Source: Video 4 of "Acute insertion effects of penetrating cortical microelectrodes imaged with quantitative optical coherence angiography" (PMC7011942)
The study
The authors push silicon microelectrodes stepwise into the motor cortex of anaesthetised wild-type (C57BL/6J) mice, under a glass window, and image tissue and blood flow with label-free optical coherence tomography (OCT).

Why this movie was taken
It follows one mouse (W83) with a two-shank electrode (the paper is inconsistent on whether type A or B). The five frames should be baseline, insertion steps 1, 2 and 3, and a time point 30 min after the last step; no clock is printed. Each step advances about 250 µm, at a shallow angle to the surface, and takes about 30 min to image. Columns, left to right: OCT reflectance (structure, electrode, debris on the window), angiogram (bright where blood cells move), and colour flow map (velocity range 0 to 0.8 mm/s; no colour bar). Rows, top to bottom: 0-100, 100-300 and 300-500 µm below the window. Strip scans cover about 1 × 2 mm. Electrode and debris can cause shadows or artifacts.

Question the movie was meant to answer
Does the perfusion of cortical vessels change during and after electrode insertion, and if so, when, where and at what depths?

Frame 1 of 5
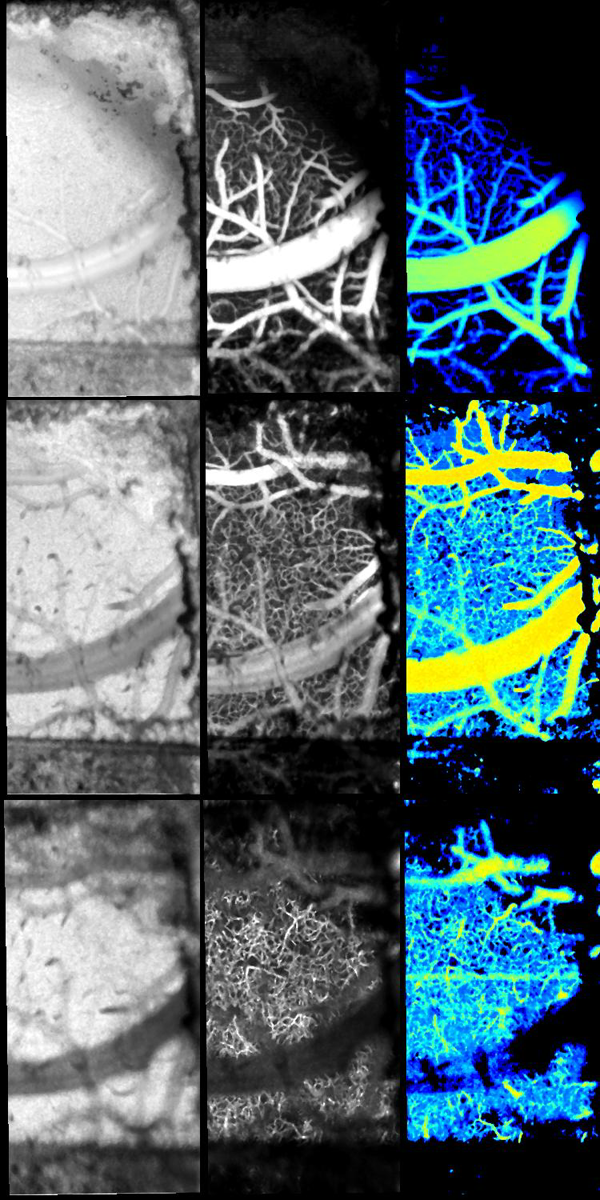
The mouse motor cortex is at rest and well perfused, with no electrode shank visible in the tissue, which fits the expected baseline. Pial arteries on the brain surface feed arterioles that dive into the cortex. These supply a capillary mesh where oxygen and glucose reach neurons, and venules return the blood to surface veins. Moving red cells generate the angiogram signal, so a vessel that is cut, compressed or stalled should drop out.

One broad surface trunk crosses the field and gathers many branches; its width suggests a vein, though flow direction is not shown. A narrower branching vessel passes over it near mid-field, between trunk and glass, and forks on the window-edge side; it is probably a pial artery. A second trunk only edges into the 0-100 µm slab, shows fully at 100-300 µm and is still traceable below, probably because the brain surface curves away from the window there, so depth below the glass is not exact cortical depth. Between the trunks, capillaries form a continuous mesh that persists at 300-500 µm. Flow is faster in the trunks than in the capillaries, as expected where many slow channels converge. The deep mesh fades beneath the large trunks, most likely because they shadow the light rather than because tissue there is unperfused.

The advancing shanks could tear, push aside or squeeze these vessels. This intact network is the reference for judging which lose flow, and whether they recover.

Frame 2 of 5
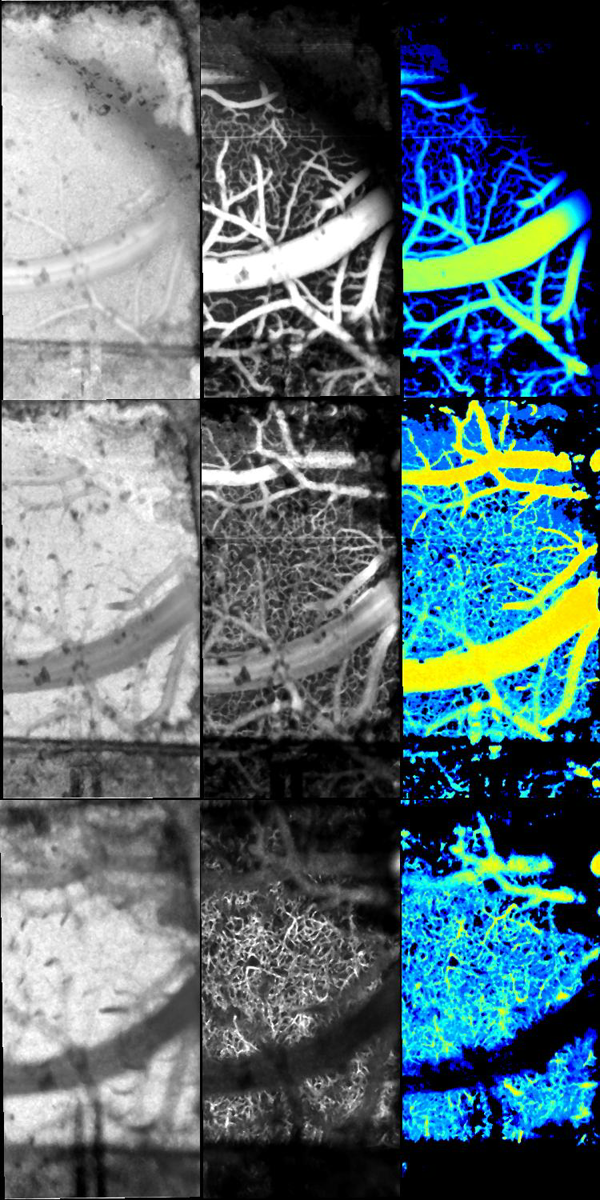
The two shanks have probably begun entering the cortex, and most of the vascular network is still carrying blood. Paired dark tracks now run from the window edge nearest the broad surface trunk toward that trunk, clearest in the 300-500 µm slab. They fit two shanks or the shadows they cast, so they do not fix the tip depth.

The trunk and its main branches stay perfused, and the capillary mesh between the two trunks remains continuous, so this step caused no widespread loss of flow. Along the tracks, and slightly to one side of them, the deep angiogram and flow map lose signal in a narrow strip, while capillaries farther along the same edge keep theirs. The shanks could be compressing or tearing capillaries there, but the shanks and the forked surface vessel above both cast shadows, which could produce the same gap. In the 100-300 µm slab, two bright spots lie on the forked vessel just where it passes over the tracks. They are probably moving blood lit a second time by light reflected from the shanks, so they are not evidence of faster flow or displaced tissue. Whether the strip refills later will help separate injury from displacement, provided the shadow itself can be excluded.

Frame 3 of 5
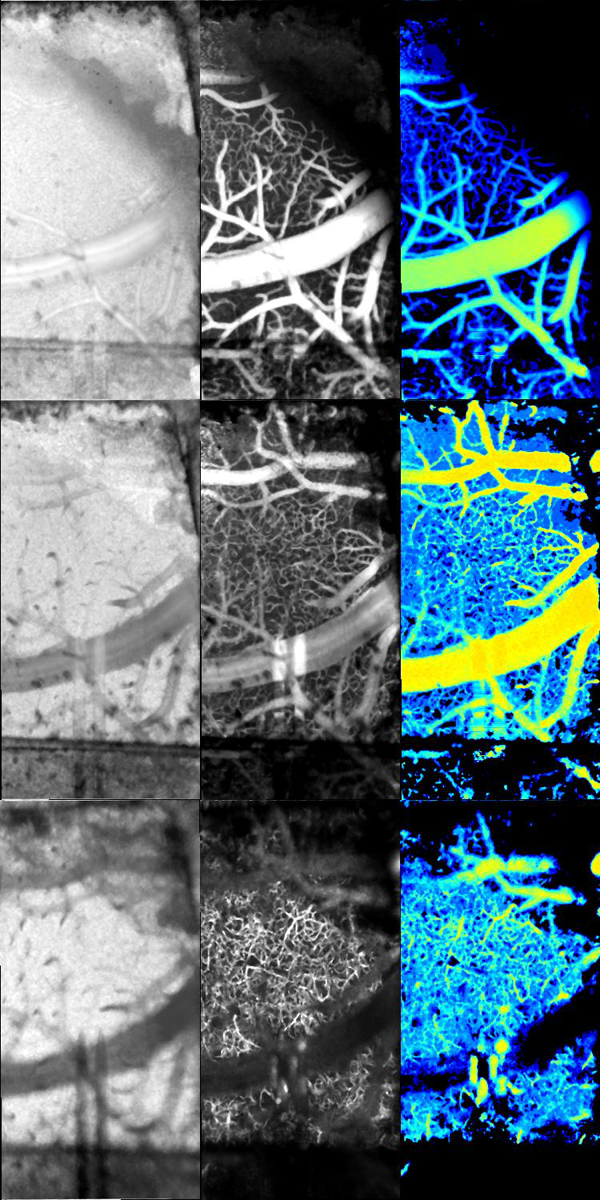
The shanks have probably advanced beneath the broad surface trunk without stopping its blood flow: their paired tracks now cross under it in the deepest slab, while the trunk and its side branches keep their calibre and flow signal above. A large pial vessel is probably spared because the shanks pass below it rather than through it.

The tissue over the shanks is being dragged along with them. The fork of the vessel that crosses the trunk now lies about 20 µm closer to the trunk than at baseline, and the trunk itself bows forward slightly at the shanks, while vessels beyond it have hardly moved. Such drag should stretch tissue behind the tips and compress tissue ahead of them.

Two bright bars cross the trunk exactly over the shanks at 100-300 µm, and fast-flow patches appear below. These are most likely light reflected from the shanks back through moving blood, not new vessels or faster flow.

The superficial mesh between the trunks remains continuous, so any perfusion loss is local. The clearest loss is at 300-500 µm, where capillaries immediately beside one shank near the tips fall to about a third of their earlier angiogram signal although the tissue there reflects light as before. Local compression or tearing could explain this, though haze and shadow from the shank could hide some vessels. Surface capillaries clearer near the second trunk probably reflect lost window debris, not recovered perfusion.

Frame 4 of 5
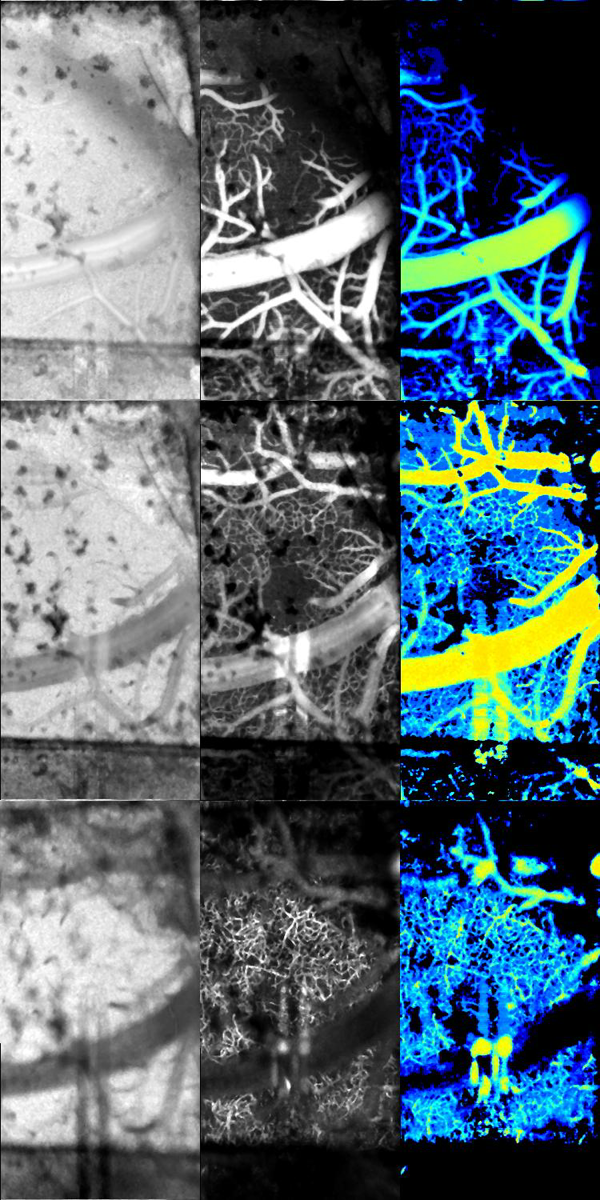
A patch of superficial cortex just beyond the broad trunk has lost detectable perfusion as the shanks advanced, their paired tracks now reaching past the trunk in the deepest slab. Capillaries that formed a continuous mesh in frame 3 fall to about a third of their angiogram signal over roughly 0.2 by 0.6 mm at 0-100 µm, and over about 0.25 mm at 100-300 µm. A surface branch that had run across this area toward the trunk persists only as a faint thread in its far part and is lost nearer the trunk, while the vessel it joins at the far end still flows.

A thread along the old course suggests a vessel that is pinched or nearly stalled rather than cut across there. The drag has grown too: tissue on the insertion side has been carried about 40 µm toward the tips since baseline, the trunk bows further forward over the shanks, and landmarks beyond the patch have not moved. The tissue between is therefore being squeezed, which probably pinched the branch and the capillaries around it; spasm or a plug could add to this. Sparse red cells or very slow flow could look the same as complete arrest.

Window debris has increased; it explains many small dark spots and the break in the crossing vessel where it nears the trunk. But tissue in the patch still reflects almost as much light, and most of the capillary mesh beneath it keeps its signal at 300-500 µm, so shadowing alone is unlikely. The deep gap beside one shank remains, though debris now shades part of it. The trunk remains perfused, and the second trunk's network still carries flow. Bright streaks over the shanks remain probable reflection artifacts.

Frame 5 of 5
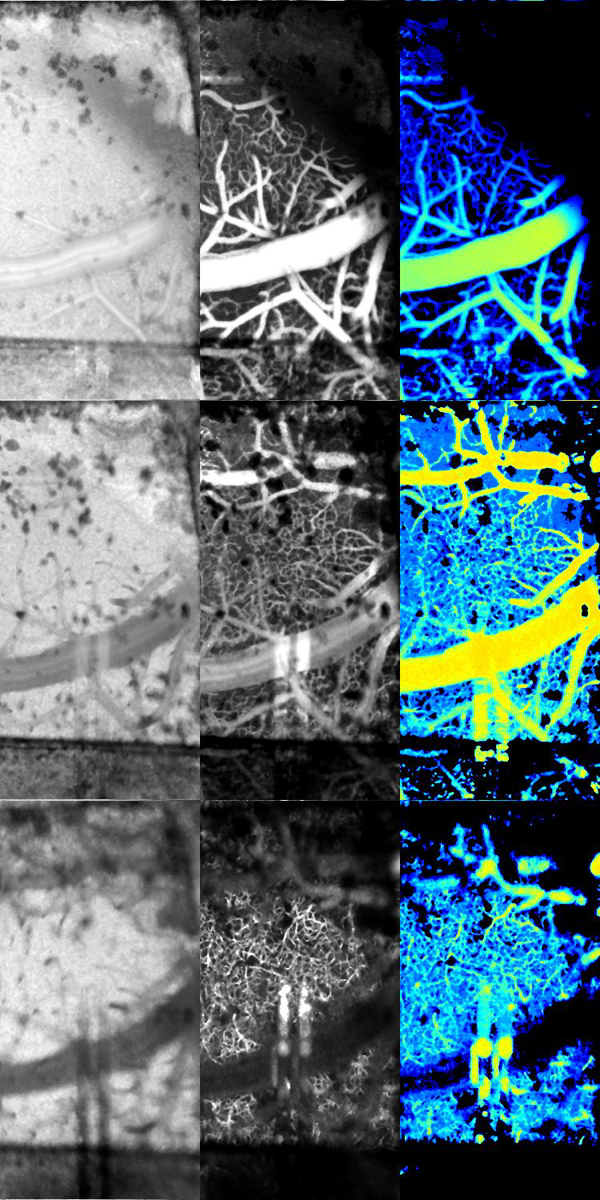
The superficial cortex beyond the broad trunk has regained blood flow while the shanks remain in place. Capillaries again form a continuous mesh across the patch that was empty in frame 4, with angiogram signal back to about its frame 3 level or above at both 0-100 and 100-300 µm, and the faint branch is full again and can be followed toward the trunk. Flow-map signal in the patch now resembles that of its surroundings.

This argues further against tearing: new vessels need days to grow, so refilling within about 30 min means most of these channels survived and had only stalled. The dragged tissue has not sprung back, since the trunk at the shanks and the fork on the insertion side stay where the last step left them. Flow therefore returned without visible elastic recoil. Stress may have eased within the tissue without movement, a spasm may have relaxed, or a temporary plug may have cleared; this frame cannot choose between them.

Recovery is not complete everywhere. At 300-500 µm, capillaries in a narrow strip beside one shank, at the tips and back toward the insertion edge, remain sparse, while the deep mesh farther away keeps its signal. These could be injured or still compressed, although scatter from the shank may hide some. The segment of vessel that passed over the trunk can no longer be traced there, yet its limbs on both sides still carry flow; it may have been flattened against the glass or shifted. Restored flow does not show that vessel walls are undamaged.

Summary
Pial arterioles supply the cortical capillary mesh, and venules return its blood to surface veins. Assuming the expected sequence, with about 30 min of imaging per step, the intact baseline (frame 1) showed moving blood in trunks and capillaries at all depths.

After steps 1 and 2 (frames 2 and 3, roughly 30 and 60 min), two shanks advanced toward and beneath the broad surface trunk, yet it and most of the mesh stayed perfused. By step 2, deep capillaries right beside one shank had lost much of their signal, and tissue over the shanks was being dragged forward. After step 3 (frame 4, roughly 90 min), the drag reached about 40 µm on the insertion side, and superficial capillaries and a surface branch just beyond the trunk nearly lost detectable flow, while most of the deeper mesh kept its signal. Tissue ahead of the dragged region was probably squeezed, pinching the branch.

By 30 min after the last step (frame 5), the patch had refilled with the shanks still in place and the dragged tissue not sprung back. New vessels could not form that quickly, so most of these channels had probably stalled rather than been destroyed.

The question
Yes. The main loss came after the third advance, in superficial cortex near and beyond the tips: roughly 0.2 by 0.6 mm at 0-100 µm and about 0.25 mm across at 100-300 µm, with capillary signal about a third of its earlier level. It had largely returned 30 min later. Frames 3, 4 and 5 show this before, during and after. The tissue kept reflecting light throughout, so debris cannot explain the loss. A second, narrower loss appeared at 300-500 µm beside one shank from frame 3 and had not recovered by frame 5. The first two steps caused no widespread deficit.

The answer is partial. Shadow and reflection hide tissue touching the shanks and could mask or mimic deep losses, and fast-flow bars over the shanks cannot be read as faster blood. The flow map lacks a scale, very slow flow may look like arrest, lengths assume the stated strip size, and this is one animal.

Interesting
1. The superficial patch failed above a deep mesh that mostly kept flowing (fairly sure; debris obscures parts). The layers may be fed or drained by separate vessels, so one shallow branch could fail alone. Two-photon line scans of surface and penetrating vessels could test this.

2. A narrower surface vessel crosses over the broad trunk near the failing branch (fairly sure in early frames) and can no longer be traced over the trunk in frame 5, though both limbs still flow (moderate confidence). It is probably an artery crossing a vein, which would make pinching against the glass possible and could make the deficit a supply failure instead of blocked drainage. Doppler flow direction, an artery-specific dye or depth sections through the crossing would tell.

3. Flow returned along much of the original layout without the shanks being withdrawn and without visible recoil of the dragged tissue (fairly sure for the pattern, unsure of cause). Stress easing inside the tissue, a relaxing spasm or a cleared plug are all possible. Imaging every minute with labelled platelets and leukocytes, alongside vessel diameter and tissue strain, could separate them; a dye-leak test would show whether reopened walls are intact.

4. Deep capillaries beside one shank stayed sparse while the patch refilled (moderate confidence; shank scatter could hide vessels). Two outcomes may coexist: lasting loss at the shank and a reversible stall ahead of it. Withdrawing the shanks and imaging again would show whether the strip refills.

